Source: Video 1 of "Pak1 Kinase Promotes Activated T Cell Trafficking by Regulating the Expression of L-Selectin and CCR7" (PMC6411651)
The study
The authors use mice with a T cell-specific deletion of Pak1 and ask whether Pak1 influences T cell migration and trafficking in vivo, and by what mechanism.

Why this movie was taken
To watch transferred cells in a living, anaesthetised C57BL/6 mouse by two-photon microscopy of the surgically exposed inguinal lymph node. CD4+ T cell blasts (activated in culture) from wild-type and Pak1(T)-/- mice were dye-labelled and injected intravenously. In the matching figure wild-type cells are green and Pak1(T)-/- cells red; the movie's caption does not restate this. High endothelial venules (HEVs) were labelled with anti-PNAd antibody; the caption calls them blue, and they appear to be the cyan here. Magenta is not explained; it may be Evans Blue, injected to label blood vessels. The caption says 15 min after injection, but the methods say the node was also imaged before transfer, so the clock's relation to injection is unsure. Single panel; clock in min:s, 0:00 to 18:59; scale bar 50 µm.

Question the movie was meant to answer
How do wild-type and Pak1-deficient T cell blasts behave in and around the HEVs and in the node tissue?

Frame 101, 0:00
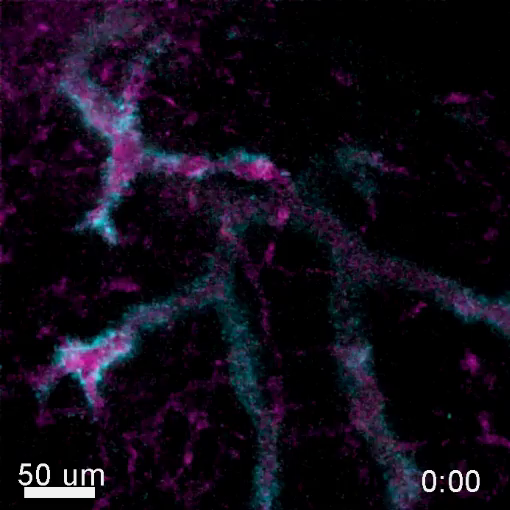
The high endothelial venules (HEVs) of this inguinal node are the gates by which blood-borne lymphocytes enter. Their plump endothelial cells carry PNAd, the sugar-decorated ligands for L-selectin. From other work, a T cell tethers and rolls on PNAd, chemokines such as CCL21 activate its integrin LFA-1, and it arrests, crawls, squeezes through the wall and then migrates through the stroma. Pak1 acts downstream of Rac and Cdc42 on actin, myosin and adhesion, so its loss could affect any of these steps. Mixing wild-type and Pak1-deficient blasts in one animal exposes both to the same vessels and flow, and the movie's opening card states which label is which genotype.

At this moment the gates are in place but I see no convincing transferred cell of either genotype, either lodged in a vessel or out in the tissue. Anti-PNAd marks a branching tree of venules roughly 20-25 µm wide, and in the brightest segments it edges the wall around a core of the second signal, which the card names as blood vessels. That fits a blood tracer, probably Evans Blue, filling the lumen; the same signal in finer strands between the venules probably marks capillaries, or cells that have taken up dye. The blasts have probably not yet arrived or stuck, though a dim cell inside a bright lumen could be missed.

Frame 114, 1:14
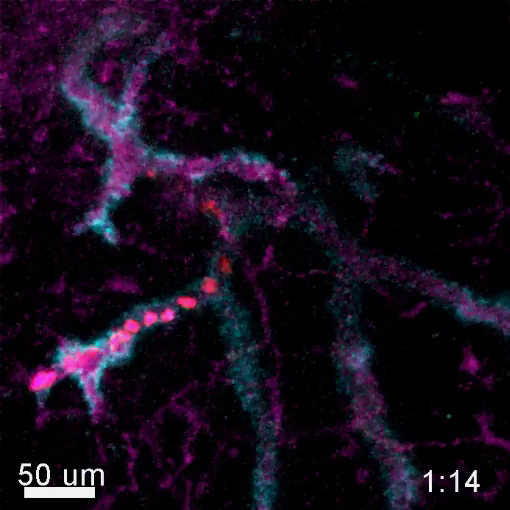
The first Pak1-deficient blasts are now reaching the HEVs, and nearly all contacts are brief. Isolated cells appear near the venule fork and in the descending branch at 0:51 but are gone by 0:57, so they were carried past or rolled on without arresting. Cells that only now appear would fit a recent transfer, but passing cells alone cannot date the injection.

At 1:14 a chain of about ten similar profiles, mostly 12-20 µm apart, lines one PNAd-bearing branch that was empty 5 s earlier. It could be a burst of blasts entering together, but the spacing suggests one cell, or a few, caught repeatedly at successive depths of one stack while moving along the vessel. If so, covering nearly 200 µm in several seconds means tens of µm/s, compatible with L-selectin-mediated rolling or with a cell barely slowed by the wall. Flow direction is not readable. No convincing wild-type cell is visible and none has crossed the wall, so the genotypes cannot yet be compared.

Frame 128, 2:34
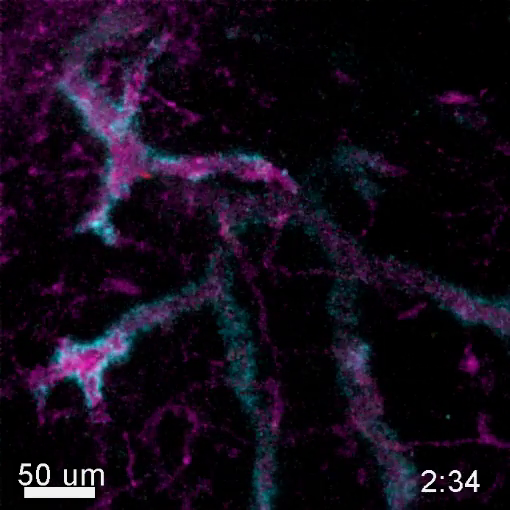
The HEV wall let its first rolling cells go but appears to have kept one small profile. The whole chain along the lower branch is gone by 1:20, 6 s after it was seen, leaving bare PNAd-lined wall. Ten arrested blasts would be unlikely to detach together, so this supports one or a few cells in fast transit, although a burst that failed to stick is still possible. L-selectin tethers break within seconds, and without chemokine-triggered integrin activation a rolling cell is carried on.

In contrast, a small profile with the Pak1-deficient label has stayed at the lower edge of the upper fork since 1:14, about 80 s, and looks slightly elongated by 2:34. Staying put against flow suggests firm arrest, probably through LFA-1, and the elongation may be the start of polarisation. It is dim and only about 6 by 8 µm, narrower than a typical blast, so it could be part of a cell or a fragment. Crossing is not shown, and with no convincing wild-type cell the genotypes still cannot be compared.

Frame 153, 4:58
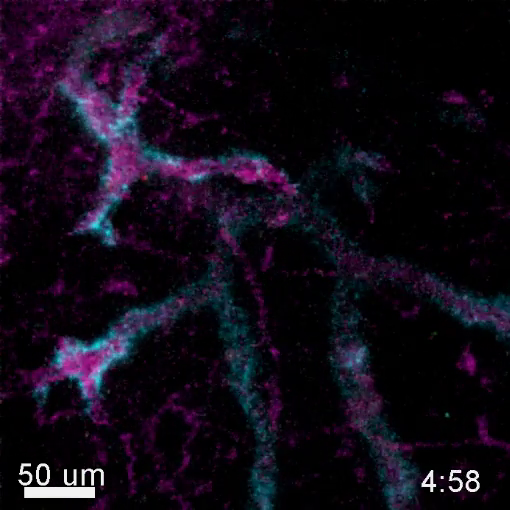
The HEVs keep no clear new blast over these 2 min 24 s, although one Pak1-deficient blast passes through. A full-sized profile, about 9 by 17 µm, lies in the curved upper-left HEV at 2:40 and is gone 6 s later, another transit without arrest.

The one profile kept at the fork, with the Pak1-deficient label, holds its place on the outer edge of the wall. It has now stayed for about 3 min 45 s without measurable crawling, far longer than a selectin tether lasts, so it is firmly held. The elongation I read as possible polarisation at 2:34 did not last: the profile is compact by 2:57, nearly lost at 3:49, clearer at 4:35 and only a faint 3 µm dot at 4:58. Since it returns at the same spot, small focus shifts are likelier than detachment or crossing. It could be a stalled cell, the tip of one lying at another depth, or a fragment.

A fixed speck out in the stroma is also only about 3 µm and has a mixed signal rather than clean wild-type label, so it is not a blast. Entry looks sparse, though fast rollers could be missed, and the genotypes still cannot be compared.

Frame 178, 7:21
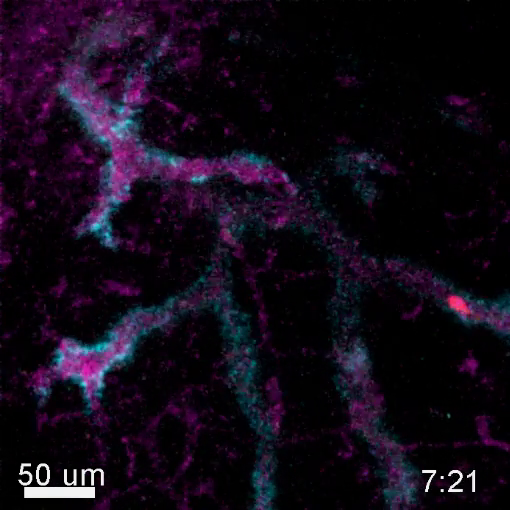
A full-sized blast has now reached the right-hand HEV: between 7:15 and 7:21 one Pak1-deficient cell appears within the venule's outline. At about 10 by 18 µm it is the first profile of convincing blast size since the single pass at 2:40. It is a single profile rather than a chain, so it may be moving slowly or have just stopped, but one sighting cannot separate rolling from arrest. Its stretch along the vessel could be shear deformation or polarisation, but a faint smear continuing along the branch favours movement during the scan.

Meanwhile the profile at the upper fork fades by 5:43 and is not seen from 6:06 onward. That weakens my reading of firm arrest: it may have detached, slipped out of focus or been only a fragment, and no crossing was seen. The stromal speck stays small and fixed, so it is probably debris. Arrivals remain sparse, and no wild-type blast has appeared, so the genotypes still cannot be compared.

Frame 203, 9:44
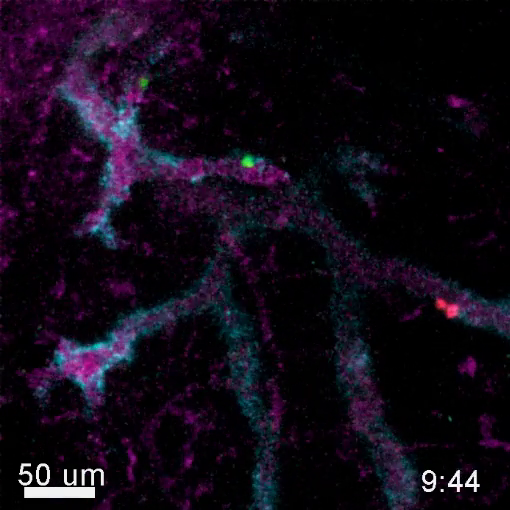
Blasts of both genotypes are now holding on the HEV wall. The Pak1-deficient cell has stayed in the right-hand branch since 7:21, which settles the earlier question: it arrested, so losing Pak1 does not abolish firm adhesion. By 7:43 a second, smaller Pak1-deficient profile sits beside it while the first keeps its size, so the labelled area nearly doubles. A second cell lodging next to the first is therefore likelier than one cell squeezed into two lobes. The pair stays 9-13 µm apart with little net travel.

The first wild-type blasts also appear. One, rounded and about 9 µm, lodges in the upper branch by 8:01, and a smaller, dimmer one lodges beside the side branch above the fork by 8:58. Both persist through 9:44 with little crawling, so integrin-mediated arrest is likely. Others are not kept: at 8:24 about five more wild-type profiles crowd the same upper branch over some 30 µm and are gone by 8:35. As in the 1:14 chain, this is probably one or a few rolling cells caught at successive depths. Brief contact is thus shared by both genotypes, and the held cells are too few to compare.

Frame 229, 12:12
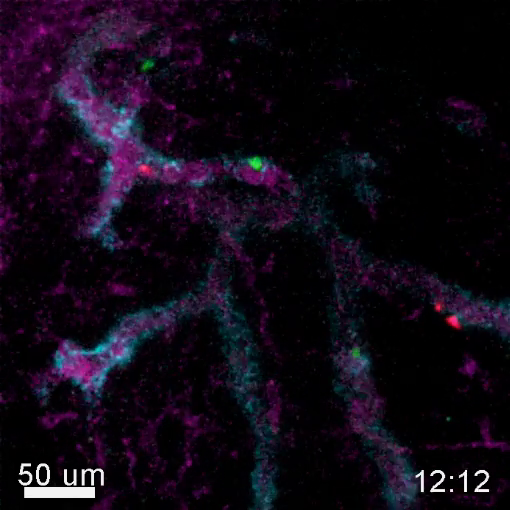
Several arrested blasts have now moved on from holding to crawling, and one is probably crossing the wall. In the right-hand HEV the larger Pak1-deficient cell shifts about 6 µm outward. By 12:12 its centre lies roughly 3 µm outside the PNAd-lined edge, whereas it had lodged well inside the outline. A projection can hide a crossing, but it does not easily place a cell beyond the labelled tube unless the wall there is unlabelled, so I call this probable transmigration. Its smaller neighbour stays at the venule, now about 15 µm away. In other work naive T cells cross the HEV endothelium in 1-2 min and then crawl in the narrow space beneath the outer sheath (PMC9715433).

Another dim Pak1-deficient cell appears at the upper fork at 10:47 and creeps about 12 µm in 85 s, roughly 8 µm/min, typical of integrin-dependent crawling. The wild-type cell at the side branch elongates and travels about 13 µm, fastest before 10:35; whether it is inside a vessel is unclear. Its counterpart in the upper branch moves only about 6 µm.

A faint wild-type cell in the lower right branch is seen only at 12:12. Both genotypes are motile, but numbers remain too small to compare.

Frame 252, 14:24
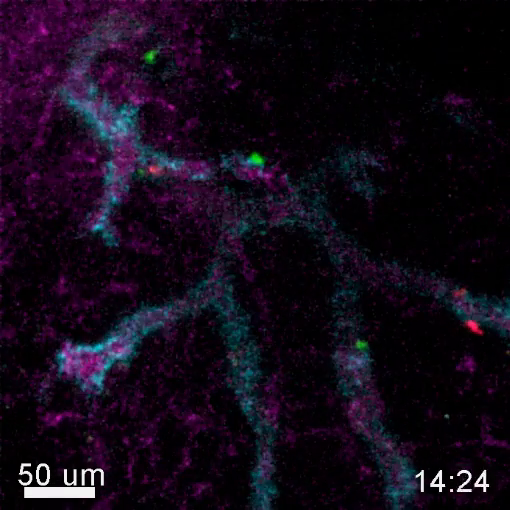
Arrested blasts of both genotypes keep crawling on the HEVs, while others only pass. In the right-hand branch the larger Pak1-deficient cell travels about 15 µm along the outside of the PNAd-lined edge, roughly 7 µm/min. The smaller one moves across the venule toward the opposite wall, widening their gap from about 15 to 27 µm, so they are two cells. Staying just outside the wall while following it fits crawling in the perivascular space after crossing; naive T cells do this at about 5 µm/min (PMC9715433).

At the upper fork a dim wild-type cell is clear by 13:32 and stays beside the Pak1-deficient cell, which advances about 6 µm. The wild-type cell in the upper branch moves about 5 µm forward and then back again, the one by the side branch advances about 5 µm, and the lower-right one persists, suggesting arrest.

Passing cells come in both genotypes. A string of wild-type profiles runs along the lower-left HEV at 13:04 and is gone by 13:10. A Pak1-deficient streak 26-28 µm long follows the upper-left wall at 13:15 and is gone by 13:27, and another Pak1-deficient cell shows near the fork only around 13:50. These fit rolling cells smeared or repeatedly sampled during the scan.

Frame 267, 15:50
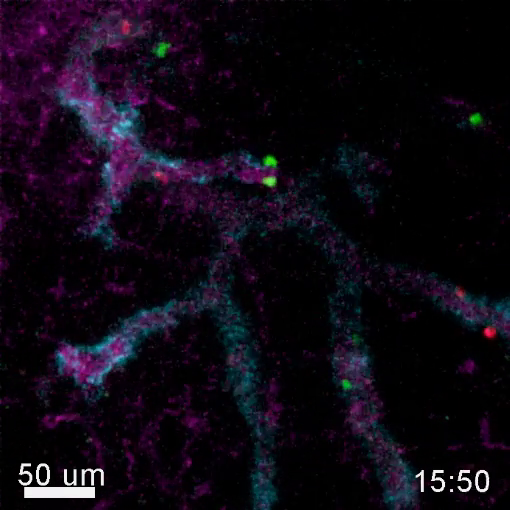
Wild-type arrivals pick up, while blasts already held keep crawling. On the upper HEV branch a second cell appears stretched along the wall at 15:04 and is round by 15:10. It then stays about 15 µm from the first, on the opposite wall, which suggests integrin-mediated arrest after rolling or fast crawling. Its signal is slightly mixed, so its genotype is less certain. At 15:33 several wild-type streaks cross the far margin, and by 15:38 one cell is lodged there beside a faint, probably deeper, vessel. In the lower-right HEV a second wild-type cell lodges by 15:15 about 30 µm from the first, which dims and narrows but is still visible, so this is a new arrival rather than one cell letting go and re-sticking. A Pak1-deficient cell shows in the curved upper-left HEV at 15:50; one sighting cannot say whether it will hold.

The larger right-hand Pak1-deficient cell moves another 12 µm along the outer edge, then rounds up, while its small neighbour stays put. The first upper-branch cell and the side-branch cell, both wild-type, each move about 10 µm, roughly 7 µm/min, a similar pace. Fresh arrests now favour wild-type, but the few cells and unknown input ratio prevent a genotype conclusion.

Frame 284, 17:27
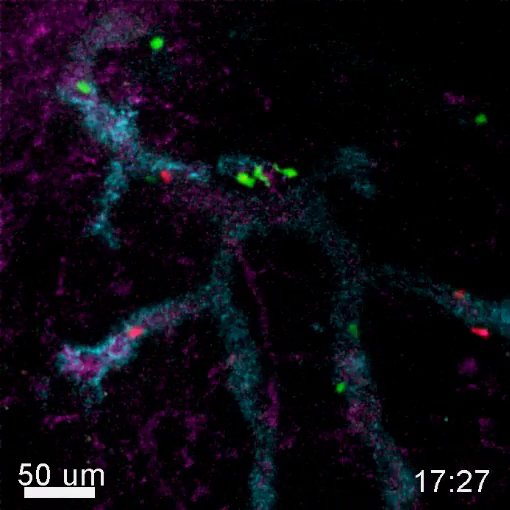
Wild-type blasts gather and change shape on the upper HEV branch, and one is probably leaving it. A third wild-type cell lodges there by 15:56 and holds. The middle cell, whose signal is no longer mixed and so is more likely wild-type, sends out thin forked processes. The right-hand one travels about 15 µm, roughly 9 µm/min. By 17:27 its front reaches about 5 µm past the end of both the PNAd and the blood-vessel signal, while a thin strand points back to the venule edge. A body beyond both labels with a narrow rear still at the wall favours transmigration over crawling inside, although a weakly labelled continuation of the vessel cannot be ruled out.

New arrests occur in both genotypes: a wild-type cell holds in the upper-left HEV from 16:13, and a Pak1-deficient cell lodges in the lower-left HEV at 17:04 and is still there at 17:27. The first lower-right wild-type cell stretches and crawls about 9 µm along its HEV after 16:35. The larger right-hand Pak1-deficient cell elongates again and turns back about 7 µm, so it can repolarise. Its counterpart at the fork barely moves. Small numbers still prevent a genotype conclusion.

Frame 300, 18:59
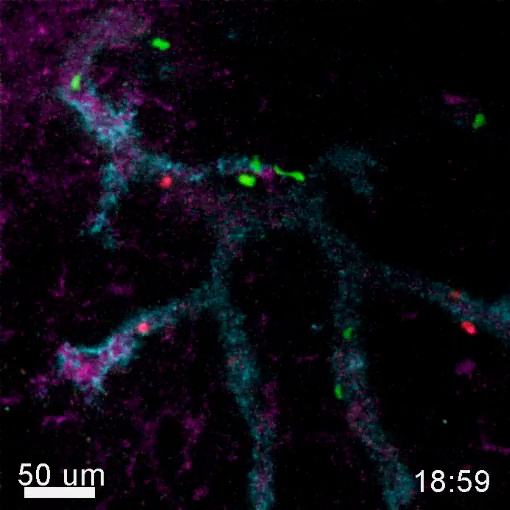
The right-hand wild-type blast on the upper HEV branch now shows rear-anchored exit most clearly. Its leading body advances about 6 µm while the tip of its trailing strand stays put, so the cell stretches to roughly 24 µm, and its front lies some 11 µm beyond the PNAd and blood-vessel signals. The rear is probably gripped in a narrow gap in the wall, or actin-driven protrusion has outpaced release of integrin adhesions there. The study's own close-up of this group is captioned as a wild-type blast performing transendothelial migration, which supports this reading. The middle cell withdraws its forked processes and moves about 7 µm, making them transient probes.

Pak1-deficient blasts also move: the larger right-hand cell continues its reversal for about 9 µm, roughly 6 µm/min, still along the outside of the PNAd edge, and the lower-left one rounds up by 18:13 and creeps about 7 µm. The dim wild-type cell at the fork is lost by 18:30, through detachment or a change of depth.

No new arrest is clear. Recording ends with about eight wild-type and four Pak1-deficient profiles. Both genotypes arrest and crawl, and each has one probable crossing, but unknown input leaves relative efficiency unresolved.

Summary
High endothelial venules (HEVs) admit blood-borne lymphocytes. In other work, L-selectin tethers them to PNAd, chemokine-activated LFA-1 arrests them, and they crawl before crossing the wall. Here the PNAd-lined tree is in place at 0:00 with no convincing blasts. The first contacts are brief and Pak1-deficient: cells seen at 0:51 are gone by 0:57, and the chain of profiles at 1:14 vanishes within 6 s, consistent with rolling. Later passes come in both genotypes, wild-type at 8:24 and 13:04, Pak1-deficient at 2:40, 13:15 and 13:50. A Pak1-deficient cell lodges in the right-hand HEV by 7:21, and wild-type cells lodge from 8:01. From about 10 min, cells of both genotypes crawl, often at 6-9 µm/min. The larger right-hand Pak1-deficient cell lies just outside the PNAd edge by 12:12 and follows it. Later arrests are mostly wild-type. Three such cells gather on the upper HEV branch, where one stretches to about 24 µm and extends beyond the vessel signals by 18:59. About eight wild-type and four Pak1-deficient profiles remain at the end. Most lie on or beside HEVs, so the movie captures arrest, crawling and probably the first crossings, not migration deep in the tissue.

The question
The movie answers this partly. Its opening card confirms the genotype labels. Blasts of both genotypes stay on HEVs for minutes and crawl (9:44, 15:50, 18:59), so Pak1 is not strictly required for either step. Leaving aside the small early profile at the fork, about nine wild-type and four Pak1-deficient cells are held at some time, while about three wild-type and six Pak1-deficient sightings pass without being held. That hints at less efficient arrest without Pak1, but the counts are tiny, fast passes are missed between samples, and one cell can give several sightings. One cell of each genotype probably crosses the endothelium. The wild-type one extends away from the vessel, and the study captions its close-up of that group as transendothelial migration; the Pak1-deficient one stays along the outer edge. Stromal behaviour is essentially unanswered here. In the companion movie taken 1 h after injection, cells of both genotypes lie outside the PNAd-labelled HEVs, so Pak1-deficient blasts can enter the tissue.

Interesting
1. Three wild-type blasts gather at one end of the upper HEV branch (15:56-18:59). It may be an entry hotspot; T cell crossing is known to concentrate at preferred HEV sites (PMC9715433). Clustering is clear, but the cause, such as rich chemokine or ICAM-1 or slow flow, is a guess. Mapping arrests over many venules, with flow tracers and CCL21 or ICAM-1 staining, would test it.

2. One of these cells advances beyond the PNAd and vessel signals while its rear strand stays fixed at the venule edge (17:27-18:59). A gap in the wall probably grips the rear, or integrin release lags. I am confident of the stretching and fairly confident of the exit, not of the mechanism. Depth-resolved imaging with a labelled basement membrane, and LFA-1 blockade after arrest, could separate these.

3. The larger right-hand Pak1-deficient cell follows the outer HEV edge, rounds up, then reverses (12:12-18:59). This may be a search for an exit from the perivascular space, where normal T cells also crawl long distances (PMC9715433). Pak1 loss might weaken persistent polarity, but a wild-type cell on the upper branch also went forward and back (12:12-14:24). The reversal is certain, a genotype effect very uncertain. Many three-dimensional tracks with dyes swapped would test it.

